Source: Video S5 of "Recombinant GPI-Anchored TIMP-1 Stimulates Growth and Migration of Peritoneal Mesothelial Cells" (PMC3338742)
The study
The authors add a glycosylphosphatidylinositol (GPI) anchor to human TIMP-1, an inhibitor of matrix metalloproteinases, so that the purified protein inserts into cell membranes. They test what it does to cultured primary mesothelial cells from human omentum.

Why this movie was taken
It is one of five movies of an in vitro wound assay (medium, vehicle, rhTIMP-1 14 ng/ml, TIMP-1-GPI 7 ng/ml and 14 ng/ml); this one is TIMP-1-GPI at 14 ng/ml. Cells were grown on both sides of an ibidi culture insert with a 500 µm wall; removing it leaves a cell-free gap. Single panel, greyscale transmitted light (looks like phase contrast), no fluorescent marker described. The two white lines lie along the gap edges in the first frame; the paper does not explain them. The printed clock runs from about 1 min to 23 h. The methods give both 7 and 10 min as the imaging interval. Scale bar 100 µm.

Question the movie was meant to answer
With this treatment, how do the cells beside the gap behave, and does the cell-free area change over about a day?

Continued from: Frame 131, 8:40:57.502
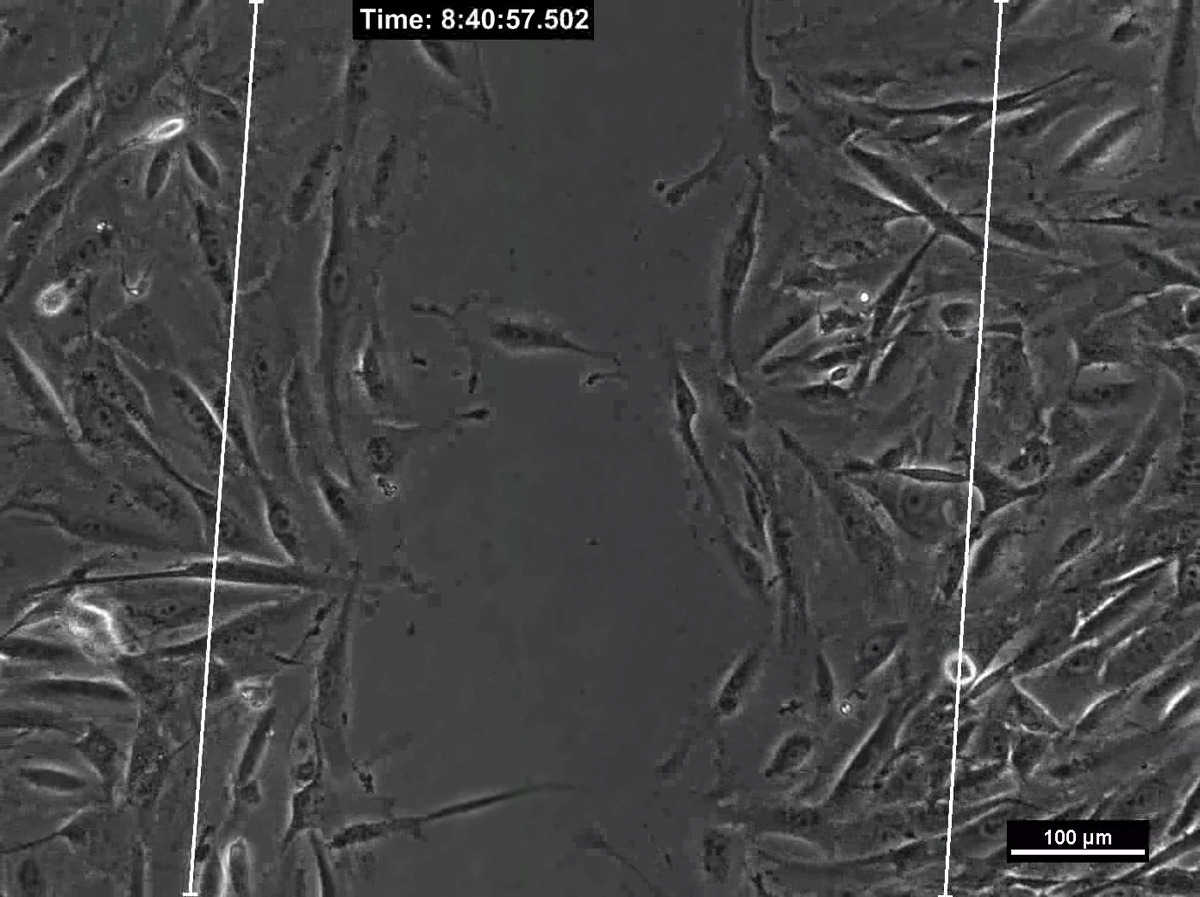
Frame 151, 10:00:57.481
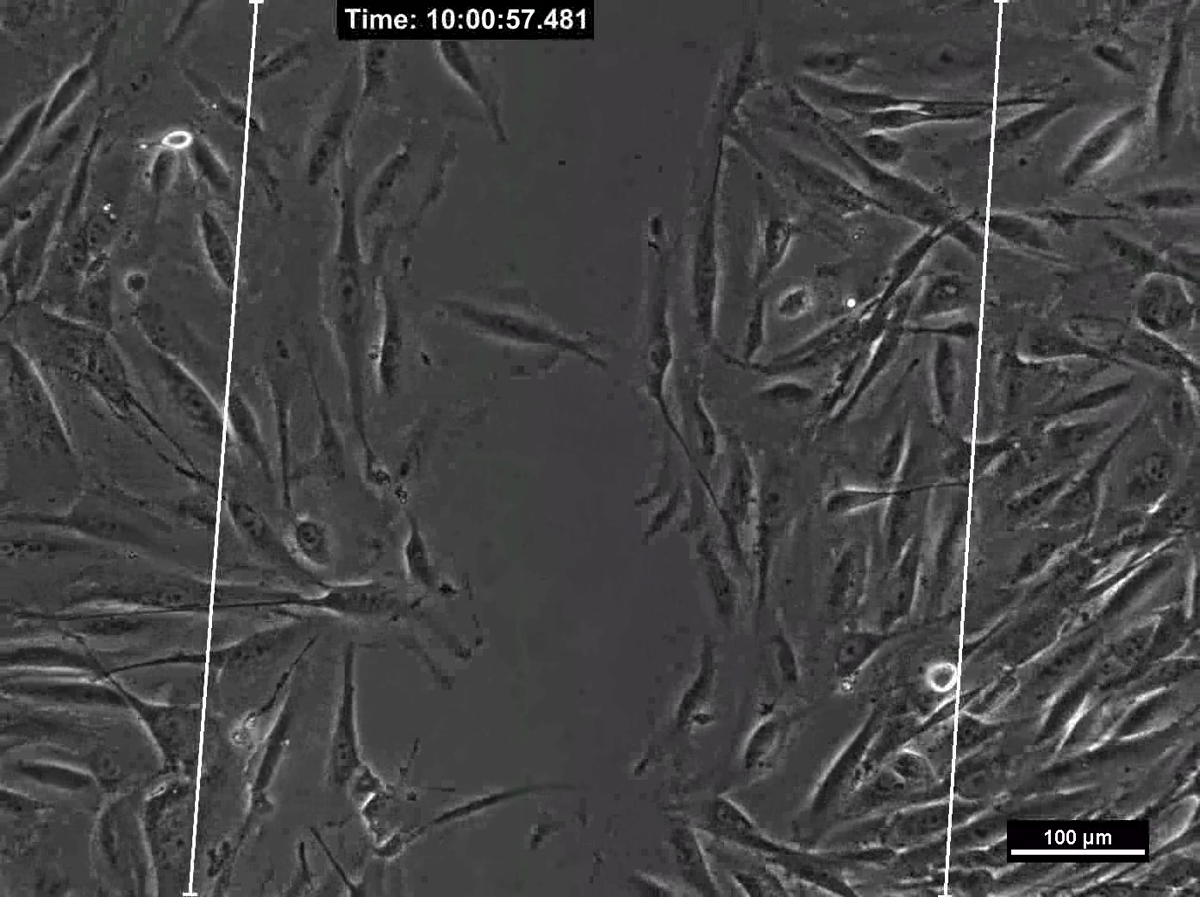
Both margins keep filling the gap, and the left leaders, long the slower ones, are now the faster movers, as mesothelial cells from that margin and from behind it migrate in. The cell that was stretching in from behind brings its body about 75 µm forward, to roughly 105 µm past the former wall, still trailing a long, thin tail. Front traction is probably outpacing rear release. Just above it, a marginal cell appears to slip past its neighbours, becoming the left leader at about 150 µm.

Right-hand leaders gain only 20-30 µm, reaching about 235 µm. Several lie parallel to the margin, and a forked, fan-tipped protrusion near the top withdraws by about 9:20, so polarity directed along the edge may be slowing them. The right half nevertheless becomes covered at least as fast as the left, so spreading and cells moving up behind also count. The lone leader has nearly stopped: its front branches withdraw and it becomes a simple spindle, still without visible contact.

The isolated bipolar cell changes for the first time. A left marginal cell reaches its near end by about 9:10-9:20, and by 10:00 its body has shortened and shifted about 25 µm into the gap, the two remaining joined. Contact or a pull from the neighbour may have released it. Roughly 190-250 µm remains between most opposing bodies. The large rounded cell behind the left margin is gone after 9:40, probably flattened.

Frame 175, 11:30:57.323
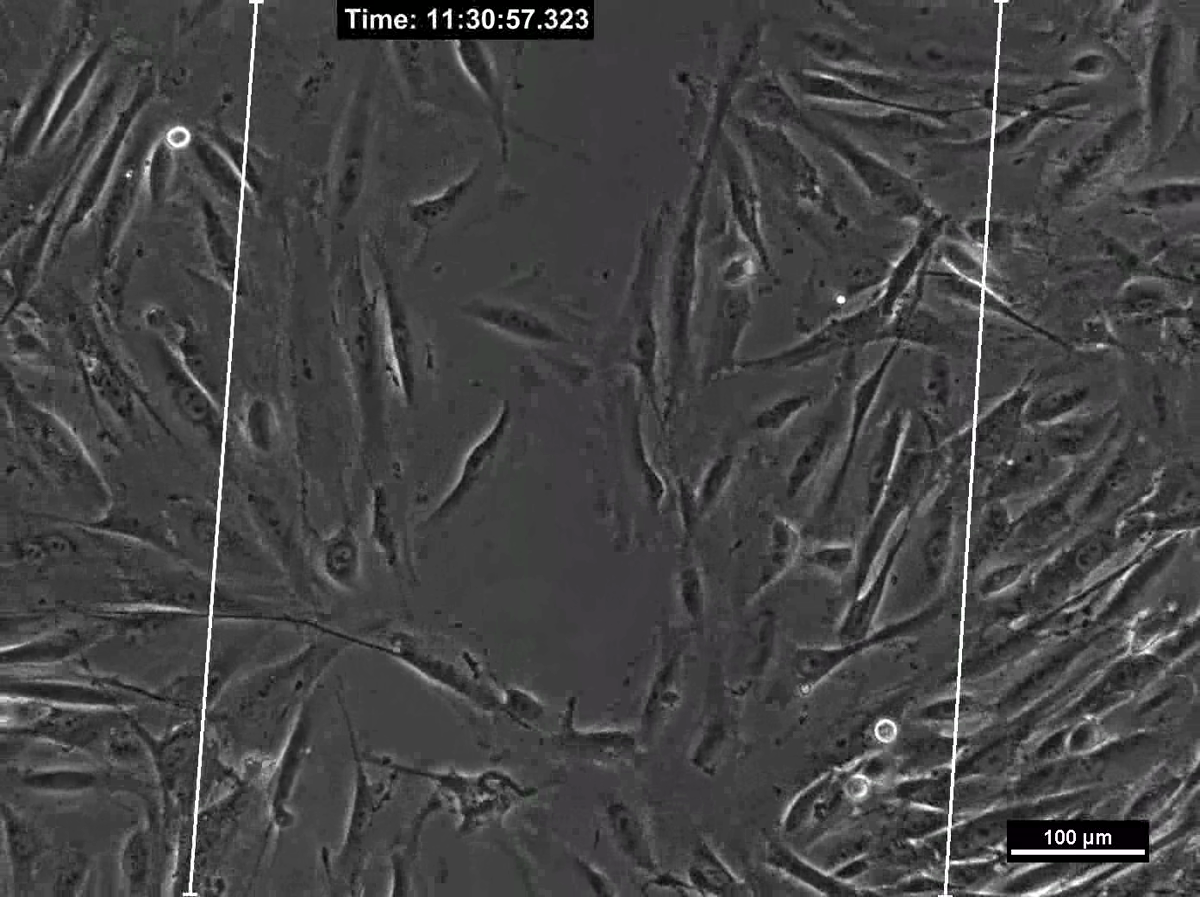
The two fronts are close to bridging low in the gap, as the left mesothelial cells advance largely as leader and follower. The left leader travels about 125 µm obliquely, to roughly 230 µm past its former wall, and the long-tailed cell follows by about 85 µm, its tail still anchored behind. From the right, a stretched cell becomes compact between 10:40 and 11:00, probably after rear release. Protrusions from the two sides come almost tip to tip at 11:10, then part, and at 11:30 about 25 µm separates them, so each front may already be probing the other. Farther up, two left-hand cells separate and enter singly; up to about 200 µm remains between bodies elsewhere.

The earlier lone leader stays put, but its rear process now seems to meet the right front's lamella. The marginal cell that had reached the old bipolar cell comes free at 10:10 and lies over it, and the pair become one branched shape that can no longer be told apart.

Behind the right front, a cell loses its long tail by 10:30, then approaches a neighbour; their dumbbell shape by 11:20 suggests contact rather than division. Nearby, two adjacent cells round up one after the other between 10:10 and 10:30 and stay stuck together; since a second cell is already visible beneath the first, this is loosened attachment rather than mitosis. Migration remains active under TIMP-1-GPI.

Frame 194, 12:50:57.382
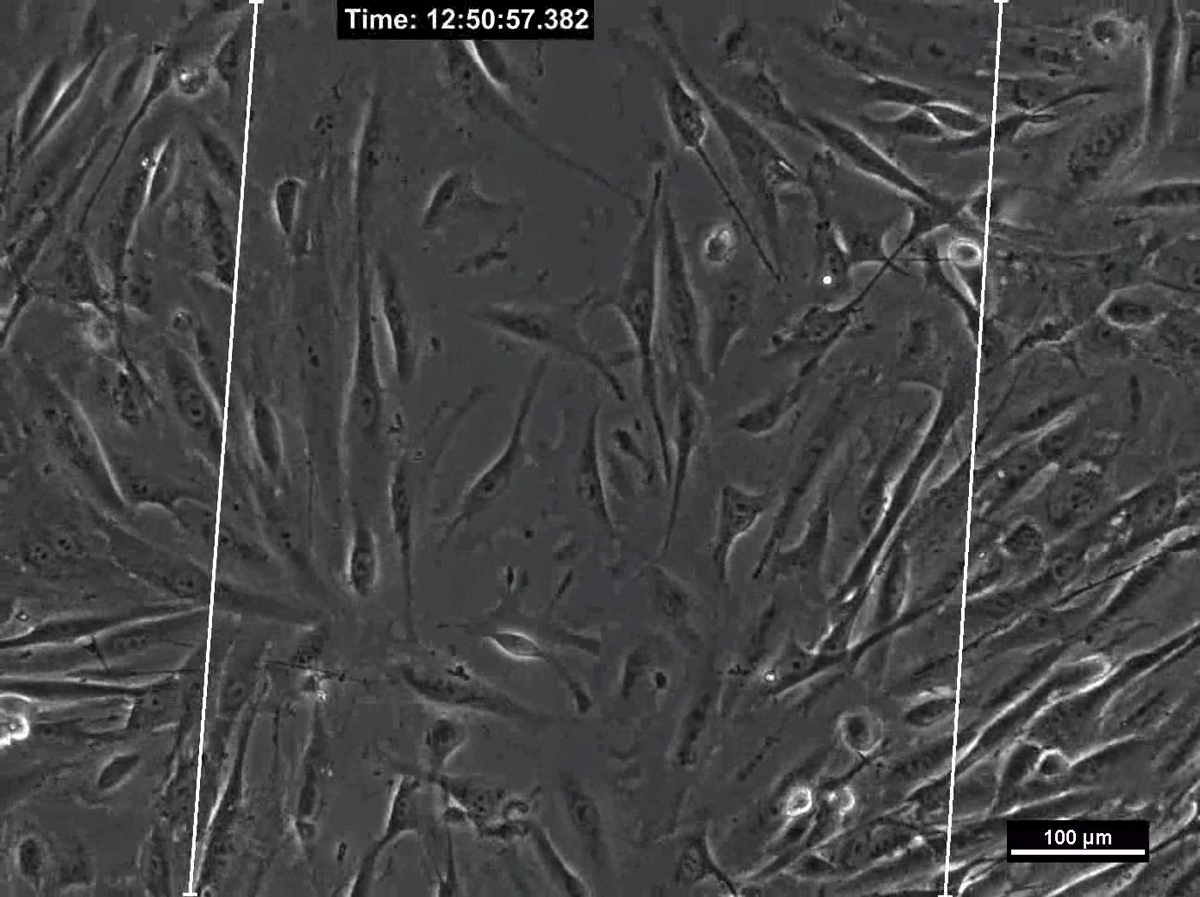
The opposing mesothelial cells low in the gap meet, and both then turn away. The left leader's tip touches the right-hand cell around 11:40. By 11:50 the right-hand cell has thrown a long, fan-tipped process up the gap, and by 12:00 its compact, ruffled body lies along that new direction, overlapping the leader until about 12:30. They then part. One, probably the right-hand cell re-polarised, is the bright spindle seen from 12:40, about 225 µm past the left wall; the other, probably the former left leader, has dropped back about 60 µm beneath its follower. Retreat and re-polarisation after contact fit contact inhibition of locomotion, though one encounter cannot prove it, and their overlap leaves the identities uncertain. The follower's long tail breaks up after 12:20, leaving beaded remnants, so rear release continues with TIMP-1-GPI present.

Elsewhere, a right-hand cell moves in by about 35 µm, narrowing the middle space between bodies to roughly 70 µm. Near the top, a left-hand cell extends a process about 100 µm by 12:10, close to the right front, but its body lags and about 150 µm remains. The earlier lone leader hardly moves.

One rounded cell behind the left margin flattens partly; two at the lower right remain round.

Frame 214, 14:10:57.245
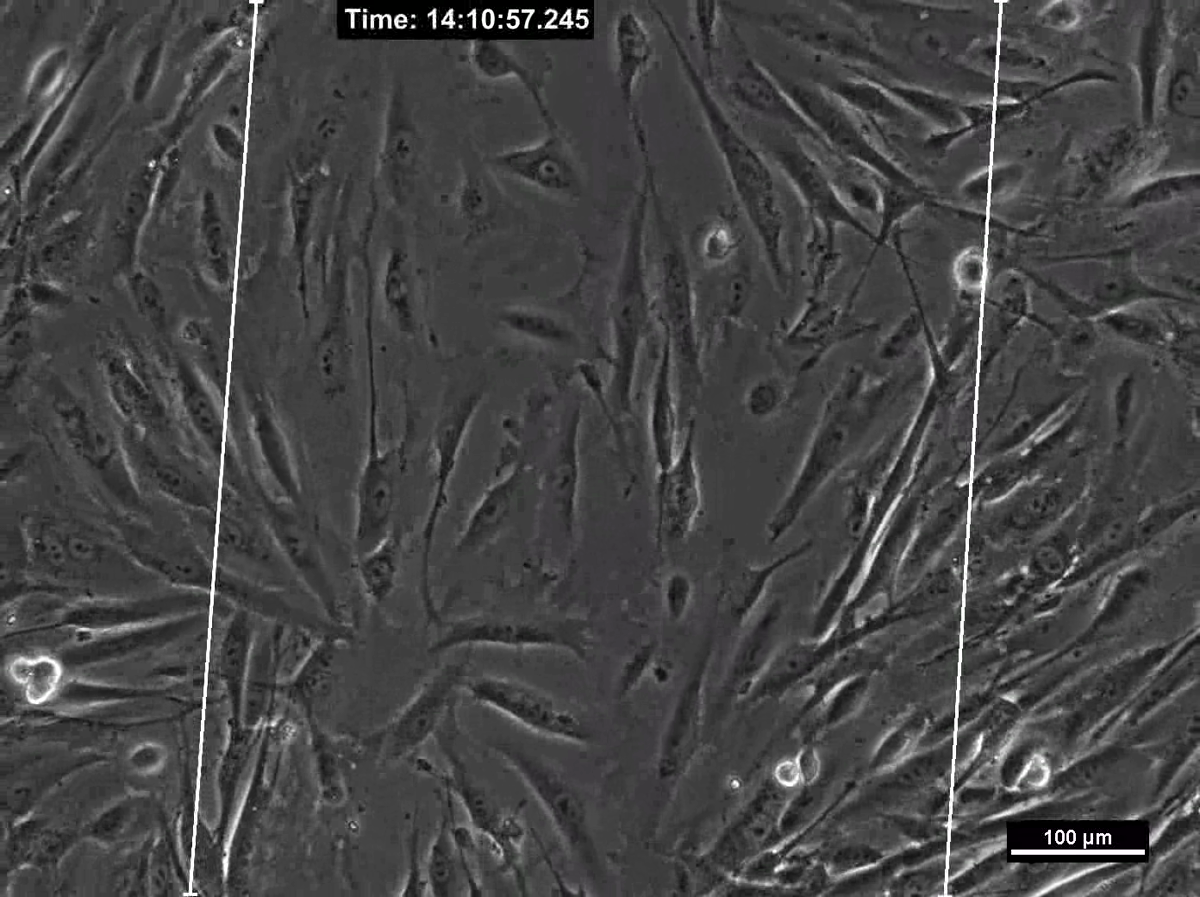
The remaining gap is breaking into pockets because many mesothelial cells now travel along it, rather than crossing it together. Near the top, the left-hand cell that had sent out a long process finally brings its body about 80 µm, mostly down the gap, after 13:20, while a right-hand cell frees its trailing process and moves about 60 µm up and inward. Spacing between bodies there falls to about 70 µm or less. In the middle, another right-hand cell moves in by about 40 µm beside its neighbours. Probably crowding and contact turn cells toward whatever space is open.

Lower down, the follower draws level with the spindle left by the encounter, mostly by 13:20, both at roughly 205-245 µm past the left wall. That spindle, probably the cell that came from the right, loses its bright rim as it flattens, suggesting firmer spreading. Left-hand cells now point radially into the small pocket behind this pair.

Behind the right wall, a bright tail withdraws about 60 µm, so rear release continues under TIMP-1-GPI. One of the two rounded cells near the lower right seems to respread while the other stays round, so they were separate cells differing in attachment.

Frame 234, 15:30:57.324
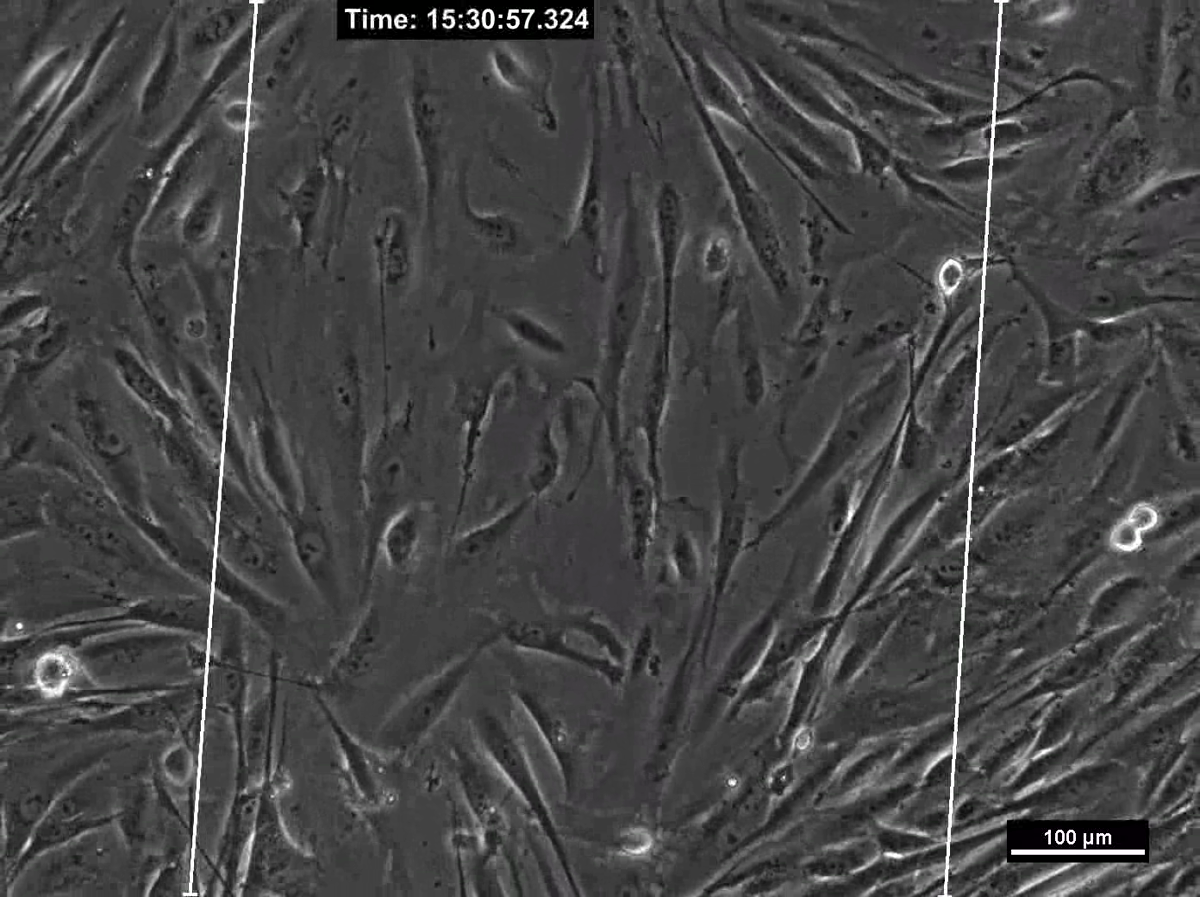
A mesothelial cell in the right-hand sheet appears to divide, the clearest such sequence so far. About 120 µm behind the former wall, it draws in its spread body around 14:50, is a bright oval at 15:00 and a sphere by 15:10-15:20, then pinches into two touching lobes by 15:30. The likely sequence is adhesion disassembly and cortical tension during mitotic rounding, then an actomyosin ring cleaving the cell; respreading of both daughters would confirm it. TIMP-1-GPI does not stop every cell reaching this step, but one division says nothing about rate.

In the gap, the upper spindle of the pair low down slides about 35 µm toward the right front, arching until its tip nearly touches a small cell there. Near the top, a triangular cell probably becomes a spindle by 15:20, aligning with its neighbours along the gap. The earlier lone leader barely moves. Thinly populated pockets remain, mainly left of centre and low down, so migration continues by local rearrangement rather than a united advance.

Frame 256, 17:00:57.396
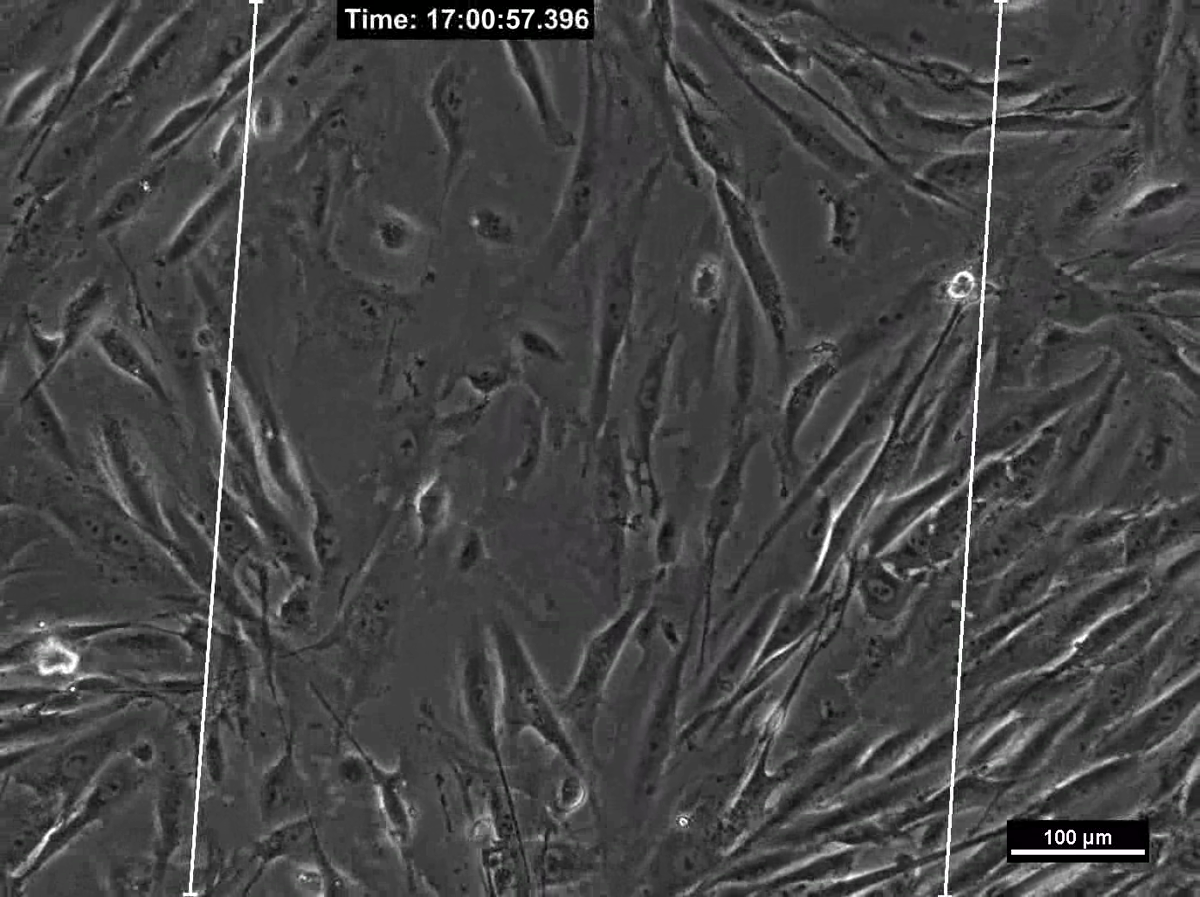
The cell in the right-hand sheet completes division. Its two lobes are still paired at 15:40-15:50, only one bright sphere is left by 16:00, and that second daughter has flattened by 16:40. Staggered respreading supports true mitosis, with each daughter rebuilding adhesions, so TIMP-1-GPI has not blocked cytokinesis in this cell.

In the gap, the arched spindle becomes compact between 15:50 and 16:00, probably by releasing both of its ends. By 16:30 it is a spindle again, slanted beside the right front, as if contact had redirected it. Below it, two spindles advance about 40-50 µm up the gap into the low pocket. Near the top left, a long-tailed cell pulls its tail in and by 16:30 spreads as a disc with a broad, rounded lamella, suggesting lost polarity.

At the right front, a cell fans out by 16:30 into space between its neighbours. Cells keep filling local openings, but the pocket left of centre remains sparse, and the part of the strip without visible cells stays near one fifth: for now, movement mostly exchanges places rather than adding cover.

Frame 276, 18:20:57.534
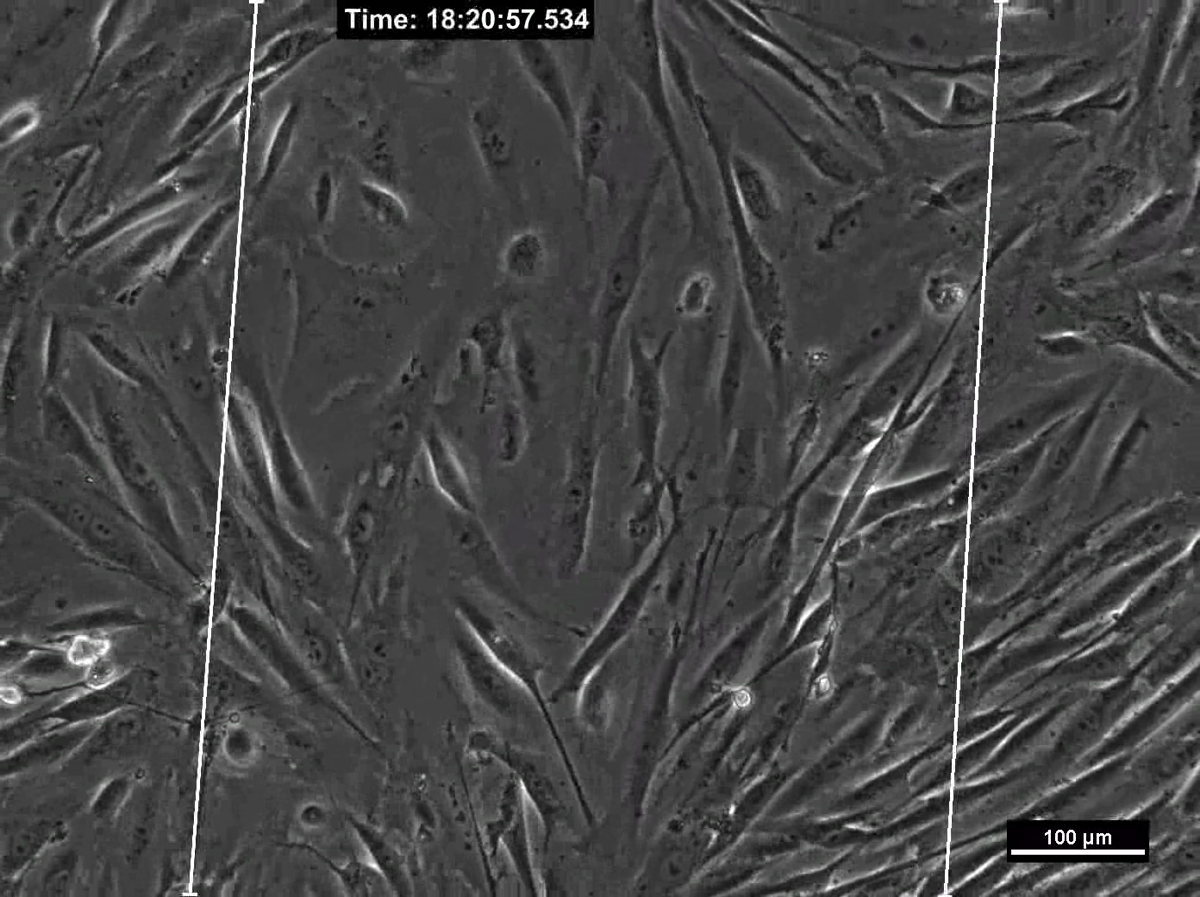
The mesothelial cells low in the gap are re-polarising and sliding past one another, so cells rearrange locally while the pocket left of centre stays sparse. A triangular cell narrows by 17:40 into a spindle slanting up the gap, and a left-hand cell stretches obliquely into the low pocket by about 18:00. Just above, a cell rounds by 17:20, then forms a spindle and shifts about 30 µm up the gap, so some rounding is a step in turning.

The disc-shaped cell near the top left is compact and tapered by 18:20, its old lamella edge still faintly visible; its loss of polarity was therefore temporary.

Along the right front, the bright part of a stretched cell is replaced by 17:20 by a knobbly clump about 50 µm back along its strand, suggesting recoil with blebbing. Two small spheres there by 18:00 could be blebs, dying fragments or rounded cells. Adhesion release and motility persist with TIMP-1-GPI, without efficient closure.

